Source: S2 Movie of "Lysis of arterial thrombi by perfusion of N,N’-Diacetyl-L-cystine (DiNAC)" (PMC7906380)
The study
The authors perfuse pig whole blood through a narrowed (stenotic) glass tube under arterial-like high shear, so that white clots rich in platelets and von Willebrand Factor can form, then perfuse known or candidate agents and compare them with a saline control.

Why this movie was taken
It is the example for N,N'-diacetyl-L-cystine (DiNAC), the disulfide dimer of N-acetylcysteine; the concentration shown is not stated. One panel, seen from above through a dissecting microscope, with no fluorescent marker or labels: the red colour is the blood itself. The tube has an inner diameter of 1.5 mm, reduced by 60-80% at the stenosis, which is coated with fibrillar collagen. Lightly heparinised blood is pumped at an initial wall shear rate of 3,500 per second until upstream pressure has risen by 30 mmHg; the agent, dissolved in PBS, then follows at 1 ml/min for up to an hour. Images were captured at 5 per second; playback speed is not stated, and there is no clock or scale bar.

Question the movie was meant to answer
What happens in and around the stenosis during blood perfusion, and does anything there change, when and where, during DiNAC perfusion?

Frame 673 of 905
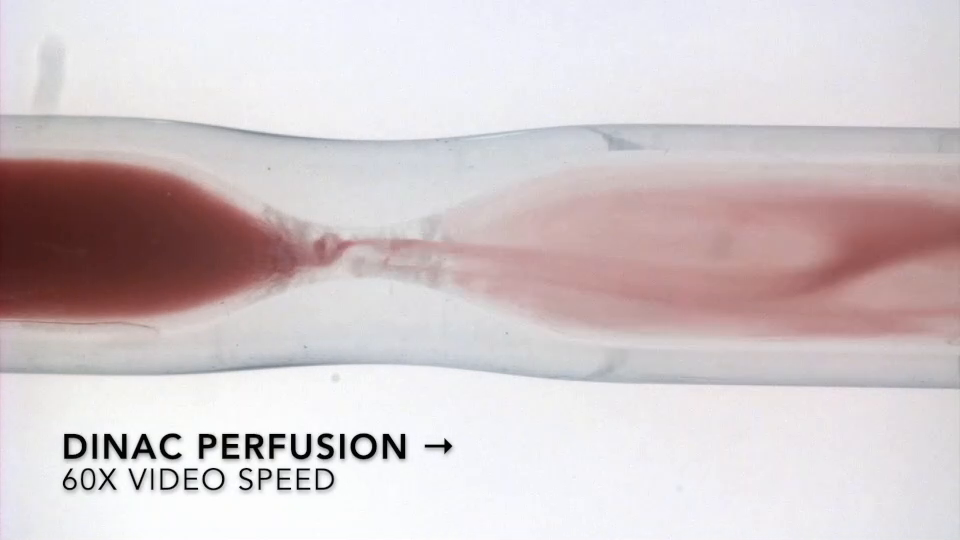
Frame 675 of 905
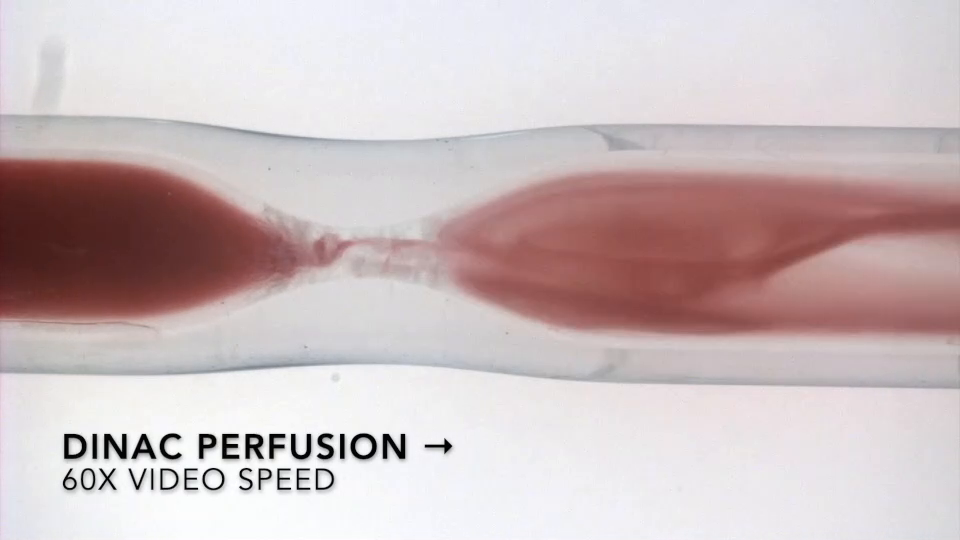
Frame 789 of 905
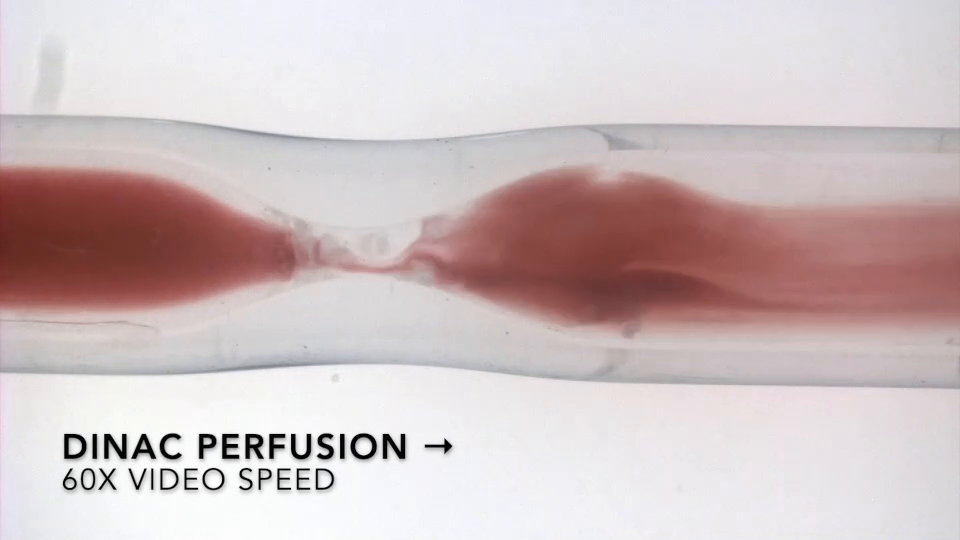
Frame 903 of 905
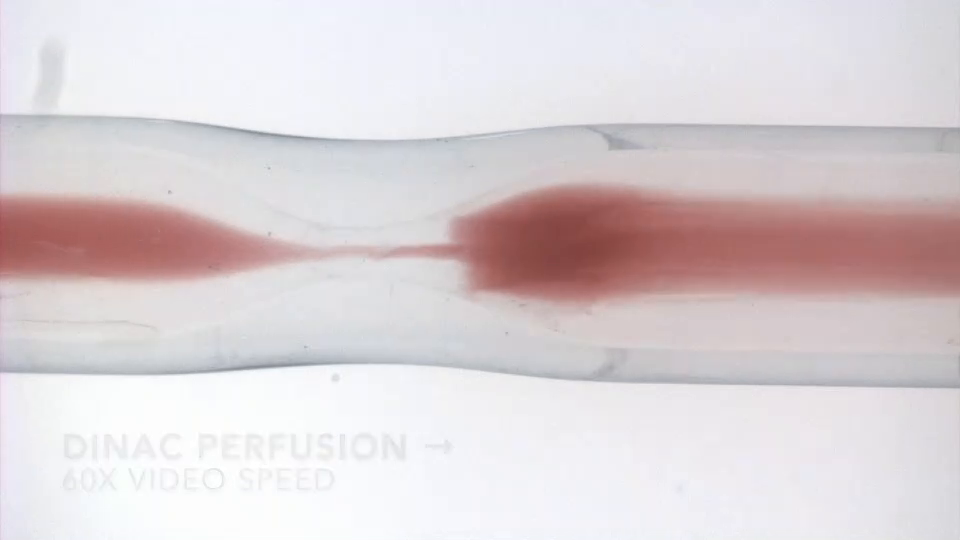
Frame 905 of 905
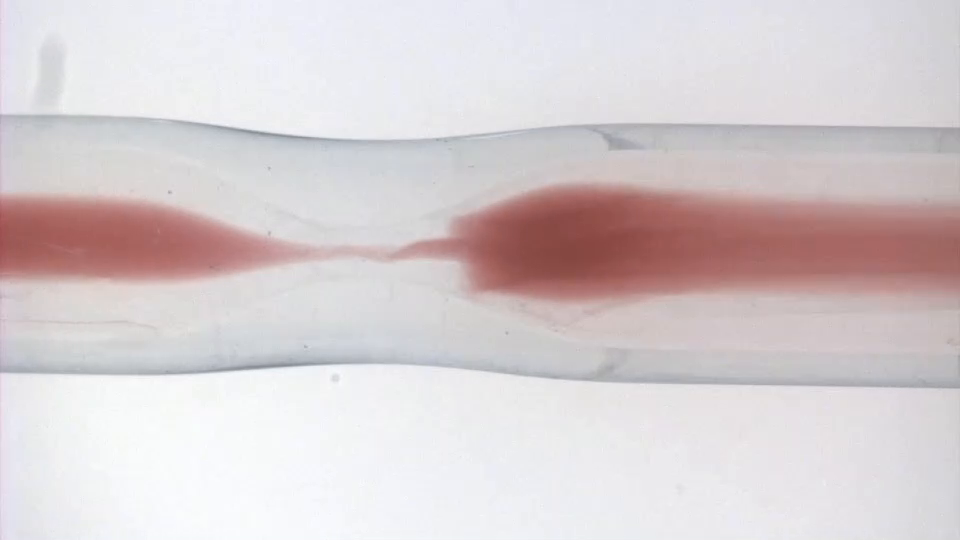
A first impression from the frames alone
The upstream end of the clot, nearest the incoming agent, is the last to go. Seen: apex and downstream masses shift and are lost while a compact grey plug stays at the upstream shoulder (675-827). It then moves into the throat (853), is a small remnant at 879 and is gone by 903. If arrival of DiNAC at the exposed face set the order, the upstream face should fail first. Inference: lower drag at the shoulder, denser packing, or shielding by retained upstream blood may protect it. Plasma VWF and other thiol-bearing proteins in that blood could also consume or compete for DiNAC.

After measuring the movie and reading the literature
Last clot scrap survives at upstream shoulder
In one of two drug movies, lumps at the narrowest point and downstream broke away first and one small patch just upstream of the narrowing went last, but the clot's upstream edge was also eaten back, and the other movie did not end this way.

First, what could not be tested: no movie has dyed drug or a run with the blood flushed out, and red hides over 90% of the upstream lumen until frame 783. The cause of any order is therefore open. The full order, upstream patch last, appears in 1 of 2 DiNAC movies.

In this movie the ranking is there but narrow. Upper-wall apex clot thins by about half between frames 711 and 725. Grey pieces drift downstream at 711-717, and the lower downstream mass leaves by about 791. A downstream upper patch lasts to 839 and fades by 845. The upstream upper patch falls from 25 at frame 839 to 7 at 879, and none is found at 895. It wins by about 25-45 frames. Its lower-wall partner fades with the downstream patch. The numbers are not clean: downstream darkness rises again to 13-16 at 853-873. I read that as blood edge because only the upstream scrap looks grey.

"The upstream end" is misleading. The upstream edge of the upper-wall clot retreats from x=80 at frame 671 to x=125 at 879, with the throat at about 180. The side facing the drug is being lost, as a front would be. The compact plug is drawn into the throat at 843-861.

S7, the other DiNAC movie, repeats half. Downstream tethered pieces stretch and go, while a near-symmetric band across the throat stays. Its edges stop moving after about frame 641. With PBS the registered clot does not change; NAC loses only downstream bits; tPA and abciximab look unchanged.

A mechanical account fits best but is inferred: lumps on the downstream side are free to leave, while lumps freed upstream are pushed into a narrowing. The paper's simulation puts drag on downstream fragments. Apex survival in S7 argues against drag alone. Shielding by retained blood is weakened, not excluded: the patch carries slight redness until about 830 and its edge retreats meanwhile. Chance in a single run remains a serious rival.

The paper describes fragmentation, tethers and downstream release, and I found no order along the tube. Fig 2A, apparently this run, and Fig 2B show late specks upstream, each with one near the throat. A model of fibrin lysis already links distal recirculation to faster distal loss. This is a small, unreplicated detail of known break-up behaviour. Scoring remnant position in the paper's 8-9 runs per dose would settle whether it is a rule.

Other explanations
1. Chance in one run: the order upstream-last is 1 of 2 movies, supported by one still series. Cannot be excluded; about 20%.

2. Visibility: red blood hides most upstream clot and edges of red streams read as dark. For: checks (late downstream rise). Against: the scrap is seen directly as a grey patch at 853-879. About 15%.

3. Retained blood shields the upstream clot or consumes DiNAC. For: a blood layer persists, narrowing from 142 to 60 px, frames 573-903; the patch has redness 7-11 until about 830, so it is not wholly free of red. Against: redness is similar to the apex patch (mostly 4-12), falls to 0-3 from 849, and the edge retreats throughout; S7 keeps clot after most upstream blood has gone. Whether the clear fluid is fresh drug was not shown. About 8%.

4. Denser or better anchored clot upstream. For: this patch is among the darkest on the upper wall. Against: darkness may be thickness or trapped red cells; S7 has dense bands along the throat. Untested; about 7%.

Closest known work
Nearest opened: PMC7906380 (source): the same runs, with fragmentation, tethers and downstream release. Left as new: only the position of the last remnant in one run (plus the Fig 2B stills).

PMC4707866 (passages read): model of tPA lysis of a fibrin clot under flow; recirculation distal to the clot speeds distal lysis, and break-off at both ends is suggested. Same: downstream flow shapes which part goes. Different: fibrin and tPA, computed, no platelet clot, no break-up.

Abstracts or openings only: PMC5547096 (tPA lysis moves as a front from the exposed edge), PMC9785393 (VWF aptamer thrombolysis; a check, opening refused at the call limit, so spatial order unchecked), PMC11106319 (strength of shear-induced platelet clots).

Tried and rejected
Counting grey non-red area by thirds of the tube: rejected, because red covers most upstream pixels and halos at blood edges count as clot. Replaced by wall strips and fixed patches, which still suffer from red in places.
First drift estimate gave large false shifts; the dot shows none.
Unregistered PBS strips showed apparent upper-wall loss; this was tube drift. After registration the correlations are 0.95-1.00 from frame 285, but 0.83/0.96/0.83 at frame 201, when blood was still clearing.
Upstream edge positions before about frame 671 were not used, as they follow the receding blood fringe.
tPA, NAC and abciximab were judged by eye only.

